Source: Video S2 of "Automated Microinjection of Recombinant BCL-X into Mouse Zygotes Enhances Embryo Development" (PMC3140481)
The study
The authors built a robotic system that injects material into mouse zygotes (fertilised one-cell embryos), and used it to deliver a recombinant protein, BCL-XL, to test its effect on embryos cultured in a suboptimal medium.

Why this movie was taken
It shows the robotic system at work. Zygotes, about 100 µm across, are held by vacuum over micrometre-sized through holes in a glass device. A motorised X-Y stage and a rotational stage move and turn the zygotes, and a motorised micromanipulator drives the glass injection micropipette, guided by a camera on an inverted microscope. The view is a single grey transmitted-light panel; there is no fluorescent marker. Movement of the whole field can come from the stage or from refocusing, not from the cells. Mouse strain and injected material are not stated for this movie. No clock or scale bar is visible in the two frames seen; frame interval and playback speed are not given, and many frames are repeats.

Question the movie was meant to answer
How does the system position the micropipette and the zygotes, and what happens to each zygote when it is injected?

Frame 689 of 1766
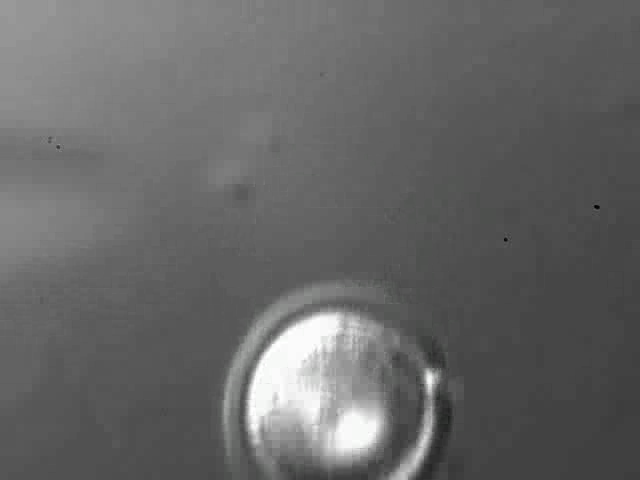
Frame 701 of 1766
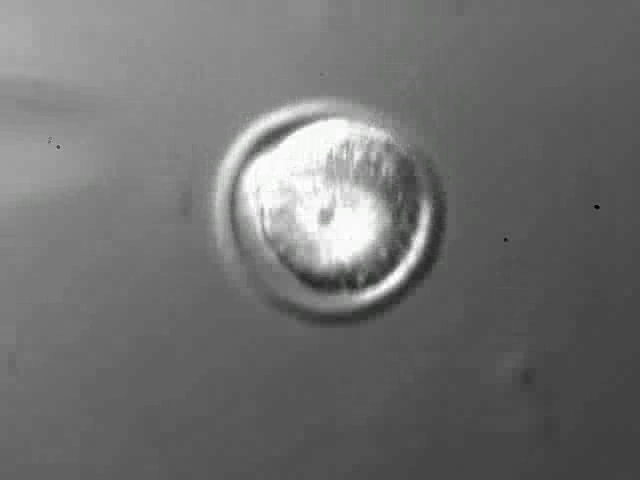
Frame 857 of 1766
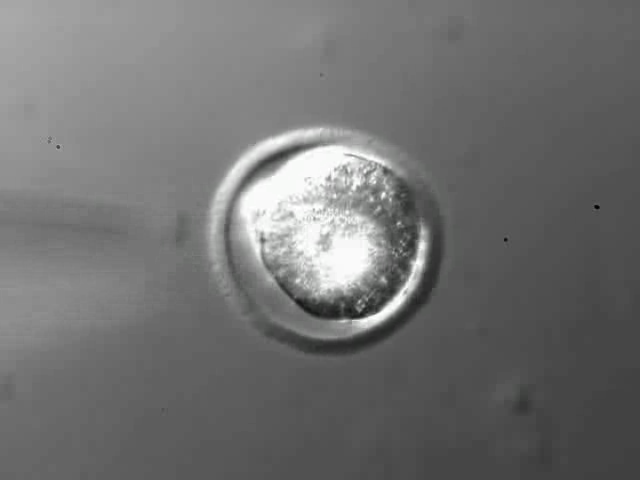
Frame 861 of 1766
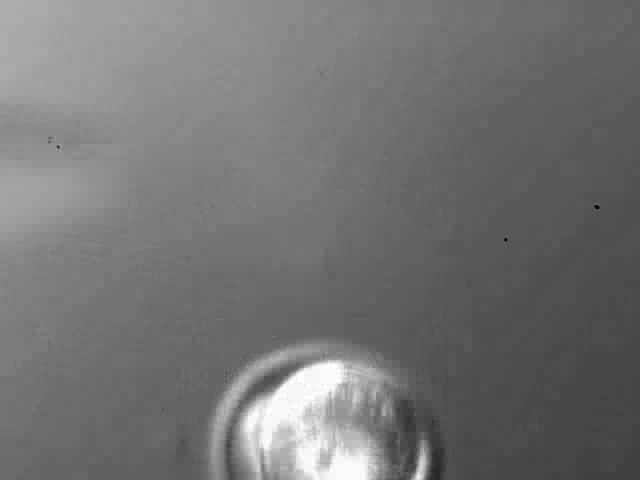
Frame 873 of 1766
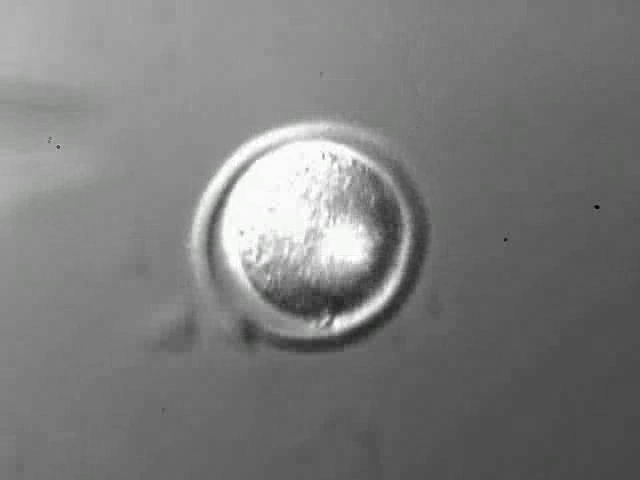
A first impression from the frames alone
Refractile lobe grows during the needle hold and disappears on withdrawal. The notes record a refractile lobe about 10 µm long growing at the deep end of the needle streaks during the hold (766–775). It was gone once the needle left, and frames 848–857 show no lasting droplet. Known from other work: a needle can push oolemma ahead of it without piercing it, so fluid enters a membrane pocket. Inference: the lobe is either such a pocket, inflated and then collapsing, or a droplet that dispersed in the cytoplasm. Its disappearance with the needle slightly favours the pocket. If so, an injection that looks normal may deliver nothing.

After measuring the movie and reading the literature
A droplet swells, then vanishes, at the needle
In one of seven injected mouse eggs a bright-edged droplet about 11 by 6 micrometres grew at the end of the needle and could not be seen after withdrawal; the movie cannot show whether its contents entered the cell, and such tip droplets before the membrane breaks are already described in a published protocol.

What this movie cannot show comes first: it has no membrane dye or tracer, so whether the lobe was enclosed by membrane, and whether anything stayed in the cell, is untested.

When a fine needle is pushed into a mouse zygote, the soft plasma membrane (oolemma) may be pierced or may stretch ahead of the tip. In the second case ejected fluid fills a pocket and can leave with the needle. The first reader saw a lobe in the fifth zygote and asked whether this had happened.

The lobe is real, in one of seven injected zygotes. At frame 766 there is a bright bead; by 775 there is a bright-rimmed oval of about 24 by 14 pixels, some 11 by 6 µm on the scale of Figure 1B. Bright pixels near the tip rise 2.1-fold, against at most 1.35-fold in the six other zygotes. Meanwhile nearby granules slide 9-10 pixels the other way, so drift does not explain it. One measurement is less favourable: the front only returns to the column the tip streak had reached at 763, so the oval may surround the tip rather than lie beyond it.

It is also lost. A tapered streak remains at 778; afterwards its place shows no ring, although part of that place lies beside saturated glare. The other movie contains no injections.

I infer ejected fluid. The estimated 0.2 pL is of the order of, though below, the smallest deposit in Figure 1E. The compartment is undecided. A sharp outline and prompt loss lean towards a pocket, but a watery droplet mixing with cytoplasm could look the same. Three tests failed to separate them: granule rearrangement also occurs without a lobe, zona displacement is ordinary at 34 pixels against 26-38, and the membrane could not be traced along the shaft.

The source text read and the injection figures opened (Figs 1, 3, S1-S4, Table 1) do not mention the lobe or a piercing check. Text S1 was unavailable. The paper's protein effect shows that delivery works across the population, which does not settle this one zygote.

The idea is known. A zygote-injection protocol describes a small droplet at the tip before the oolemma is broken, and non-delivery when the membrane invaginates round the needle (PMC6526459). What is left is one possible, unproven instance in a robotic system. Fluorescent dextran with a membrane dye would decide it.

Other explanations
1) Open aqueous droplet that mixes with cytoplasm (~40%). For: PBS or protein buffer is the paper's usual injectate; texture correlation at the lobe rows falls from 0.97 to 0.53-0.66 while rows 22-44 px below stay at 0.90 or more. Against: the texture loss is not specific (z3 0.28-0.36, z6 0.47-0.62); sharp border.
2) Needle-tip focus image or codec artefact (~8%). For: strong block compression; the oval ends at the column the tip streak had at 763. Against: neighbouring granules stay trackable; 2.1-fold growth against at most 1.35-fold in six controls.
3) Vacuole, pronucleus or granules gathered by the needle (~5%). Against: nothing of that size there before or after; growth against cytoplasmic motion.
4) Mineral oil drop, as in Fig 1B (~2%). Against: oil should persist.

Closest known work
NEAREST, PMC6526459 (opened): mouse zygote cytoplasmic injection. SAME: a small droplet seen round the tip inside the egg before the oolemma is broken; the oolemma can invaginate round the needle and nothing is delivered; success is judged by movement in the cytoplasm. DIFFERENT: hand-guided, continuous flow; loss of the droplet on withdrawal is not described in the passages read. LEFT AS NEW: at most one possible instance in a robotic system, unproven.
PMC8175685 (opened by keyword): automated pronuclear injection, success read from pronuclear swelling.
PMC8446388 (opened by keyword): piezo pulses to pass zona and membranes.
PMC8875814 (not opened, abstract opening only): oocyte penetration speed and strain.

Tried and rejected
Lasting texture change as a sign of true delivery: rejected, zygotes without a lobe changed as much or more.
Zona displacement as a sign of an unpierced membrane: rejected, fifth zygote 34 px against z1 38, z2 30, z3 26, z6 38 (z1 match weak, 0.51; z7, different setup, 11; z4 not measured because of the wipe transition). Single-row edge readings jump between structures and are not used.
Faint lobe in the fourth zygote: its bright-pixel count did not grow clearly (51 to 60); granule match there was poor, 0.43.
Bright-pixel counts after withdrawal are contaminated by the zona entering the window; the cell-frame comparison was used.
Tracing the membrane along the shaft: not resolvable.
Zygote 7 is a partial control only: other lighting and needle position.

